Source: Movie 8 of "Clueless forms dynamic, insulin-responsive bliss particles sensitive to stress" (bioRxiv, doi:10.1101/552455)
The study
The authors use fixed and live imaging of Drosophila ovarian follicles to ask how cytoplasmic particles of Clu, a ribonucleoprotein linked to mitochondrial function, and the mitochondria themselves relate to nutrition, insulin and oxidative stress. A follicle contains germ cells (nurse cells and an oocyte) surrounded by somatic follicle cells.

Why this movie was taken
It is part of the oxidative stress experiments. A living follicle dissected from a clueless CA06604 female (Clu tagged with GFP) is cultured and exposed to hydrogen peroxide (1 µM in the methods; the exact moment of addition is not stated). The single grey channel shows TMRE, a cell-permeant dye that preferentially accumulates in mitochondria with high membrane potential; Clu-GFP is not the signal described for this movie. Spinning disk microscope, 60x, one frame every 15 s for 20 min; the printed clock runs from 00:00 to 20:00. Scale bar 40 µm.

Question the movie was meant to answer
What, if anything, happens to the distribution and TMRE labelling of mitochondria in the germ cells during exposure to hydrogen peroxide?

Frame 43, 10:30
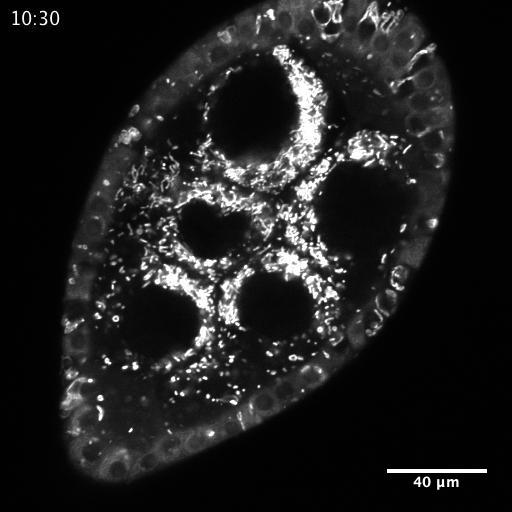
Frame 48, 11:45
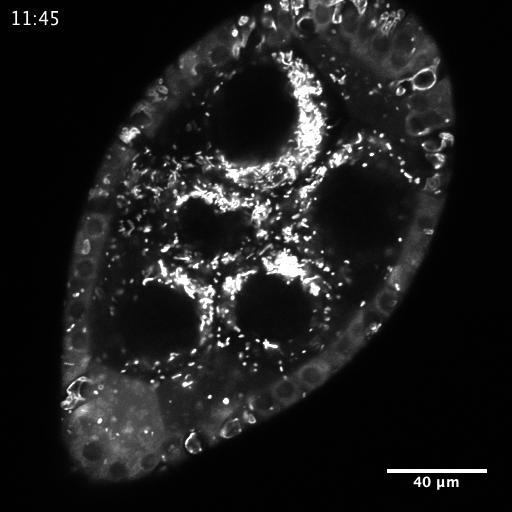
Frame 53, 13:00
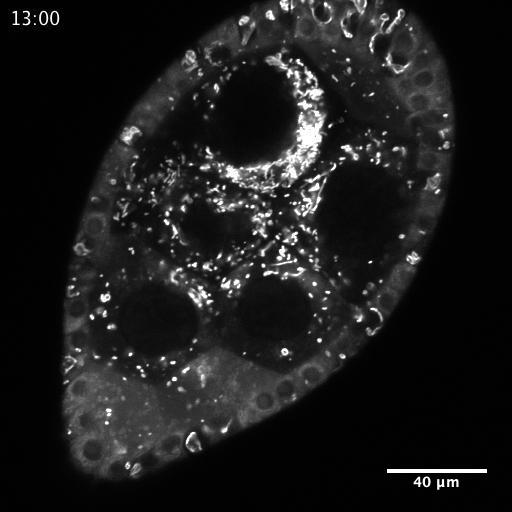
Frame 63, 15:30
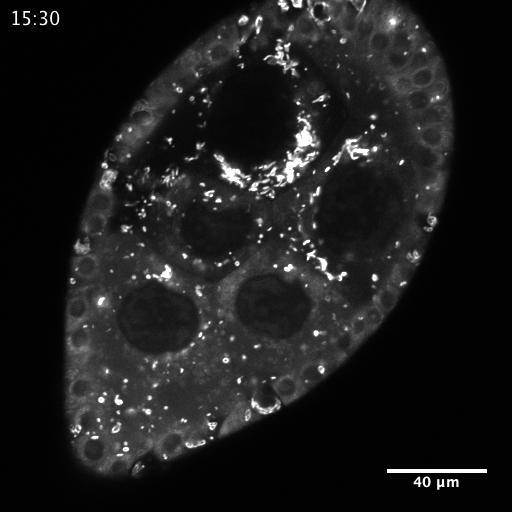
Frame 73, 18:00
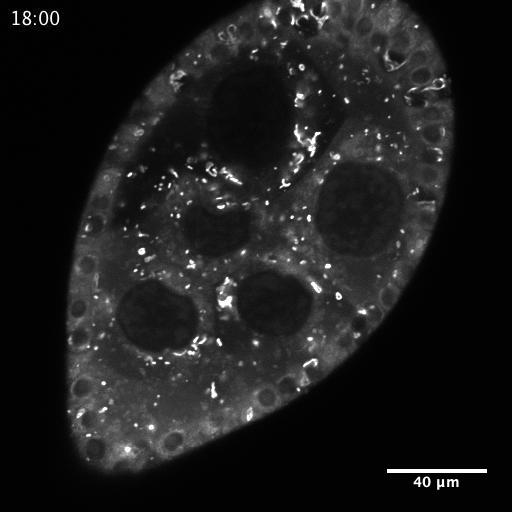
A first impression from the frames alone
Germ cells release TMRE one after another, each cell-wide and bounded by its own borders. Seen: diffuse TMRE fills one narrow-end cell (10:45-11:15) up to a straight border. It then fills the adjacent cell (12:15-13:00), the two lower cells almost together (13:30-14:15), the central cell (by about 15:30) and the right-hand cell (16:00-16:45). Established: sister germ cells share cytoplasm through ring canals, so a step lasting a minute or more is unexpected if the trigger diffuses freely. Inference: each cell behaves as an excitable unit, and a trigger (calcium, reactive oxygen or released dye) either passes slowly through the bridges or reaches cells with graded thresholds. The broad-end exception argues against a single front.

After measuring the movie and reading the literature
Fly nurse cells lose mitochondrial dye cell by cell
In one stressed fly egg follicle, dye that marks energised mitochondria filled the cytoplasm of six germ cells at cell-specific times, roughly from the narrow end over about four and a half minutes, although such cells are known to be joined by open bridges; the cause is untested.

The tests that would settle cause do not exist here: there is no long TMRE movie without peroxide, no light control, no second follicle and no map of the bridges. What follows is one follicle in one plane.

The observation holds, with corrections. Six of eight germ-cell profiles fill with diffuse TMRE at cell-specific times: the narrow-end cell at 10.8 min, its neighbour at 12.2, two lower nurse cells at 13.3-13.7, the central and right-hand cells together at 15.0-15.4. Two profiles do not: a broad-end cell rises late and weakly, and one under the columnar epithelium, possibly the oocyte, ramps. Nuclei of four cells give nearly the same times as their cytoplasm, so this is dissolved dye rather than mitochondria drifting through the plane. Drift is under two pixels. Only the first cell rises in a step; the others take one to three minutes.

In all five cells that could be tested, near, middle and far thirds rise within 0.4 min of each other, while neighbouring groups differ by more than a minute. Three of the five start slightly earlier on the far side. The central cell could not be tested. An earlier straight-line fit had suggested a gradient in the first cell; robust fitting attributes it to outlying pixels. Borders at first onset are sharp.

The interpretation is only partly supported. Cell-by-cell timing is seen. Excitability, a trigger through bridges, and even mitochondrial release in every cell are untested. Bridges do not make lag surprising: rough single-canal estimates span seconds to about ten minutes, nurse cells keep individual pH (PMC4302609), and open bridges alone are argued not to synchronise germ-cell death (PMC5577909). Graded susceptibility along the axis is my preferred reading, at about 50%. Against its simplest form, the cell with the smallest visible nucleus did not switch early.

Two further cautions. In the narrow cell, visible mitochondria faded about two minutes before the haze, so dye entry or out-of-plane release is possible. And peroxide may not be the stressor: follicle-cell flicker is as strong in peroxide-free Movie 2, though weaker in colcemide-treated Movie 3, and the authors report sensitivity to TMRE.

The source paper reports dimming and loss of potential and prints the hazy end state in Fig. S2G″, without order or borders. Figs 5 and S1 add no TMRE data. What remains new is the staggered, cell-bounded rise in six cells of one follicle. Decisive tests are an equal-light movie without peroxide, 3D bridge mapping, and triggering one middle cell.

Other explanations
(a) Trigger relayed and regenerated through ring canals, each cell excitable: about 20%. For: order among neighbours; mean advance about 28 µm/min; fast rise in A. Against: only 1 of 6 rises is fast; two pairs switch together; C, D and F switch slightly earlier on the side away from the narrow end, not expected of a relay entering from that end, though the entry bridge may be elsewhere. Bridges are not visible.
(b) Peroxide or bath front reaching the narrow end first: about 15%. Against: flat timing in 5 of 5 testable cells, depth from wall does not order them (0.43, p=0.34, n=7). Fast internal mixing could rescue it.
(c) Plasma-membrane potential change or dye entry from the unwashed bath, not mitochondrial release: about 12%. A's mean rose 36 to 68 in about 30 s with few bright mitochondria left in plane. Out-of-plane release or dequenching is the alternative.
(d) Focus, drift, bleaching or display artefact: about 3%.
Separate question, what the stressor is: TMRE/light as main or joint cause about 50%. For: follicle-cell flicker equal without peroxide (rim 0.24 in Movie 2, 0.26 in Movie 8), although Movie 3 gave 0.10; authors report follicle sensitivity to TMRE; light on TMRM causes flicker in myotubes. Against: no germ-cell collapse in Movie 2, but under 1 min of recording.

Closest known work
Nearest opened in this system: PMC5577909 (passages): bridged testis germ cells die all-or-none and synchronously; it argues bridges alone are insufficient, and that nurse-cell death does not kill the oocyte. Same: stress response in a bridged cyst. Different: radiation, testis, death markers, synchronous not staggered.
PMC4302609: individual nurse-cell pH despite ring canals and gap junctions, S9-10B; static, not mitochondrial.
PMC4244163: light plus TMRM gives depolarisation flicker in myotubes; subcellular domains.
PMC7519669: model of ROS-induced ROS release across mitochondria of one cardiac cell.
PMC11639682: ferroptotic ROS waves across cultured cells, about 5.5 µm/min over millimetres; no bridges, slower, death shown.
PMC11237086: trigger waves in frog extract; little relevant text returned.
PMC7703951, PMC11385318: nurse-cell size gradients.
Left as new: the staggered, cell-bounded rise in 6 germ cells of one follicle. Not found in the 9 searches that returned results (abstract-level, open papers only; the tenth was refused).

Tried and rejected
- Front crossing cells smoothly: not seen in 5 of 5 testable cells at 15 s resolution; E untestable.
- My earlier "jumps" wording: narrowed. Only A is step-like; pooled slope hid opposite signs.
- Size threshold: not supported, E counts against it.
- Depth from wall: not supported.
- Drift or focus artefact: not supported.
- Shared oscillation: A fluctuates (SD 5) but is uncorrelated with B (-0.2); C and D correlate with their own nuclei at 0.8.
- Repeat in Movies 2 and 3: too short; the bright/dim cell contrast in Movie 3 is static.
- F's clump region and D's clump gave poor or non-informative haze fits because bright mitochondria fill the window (R2 0.30, 0.50).
- Premise that minute-scale lag is unexpected: not upheld. One-canal estimates run 0.2-12.6 min with assumed volumes, radii and mobility.

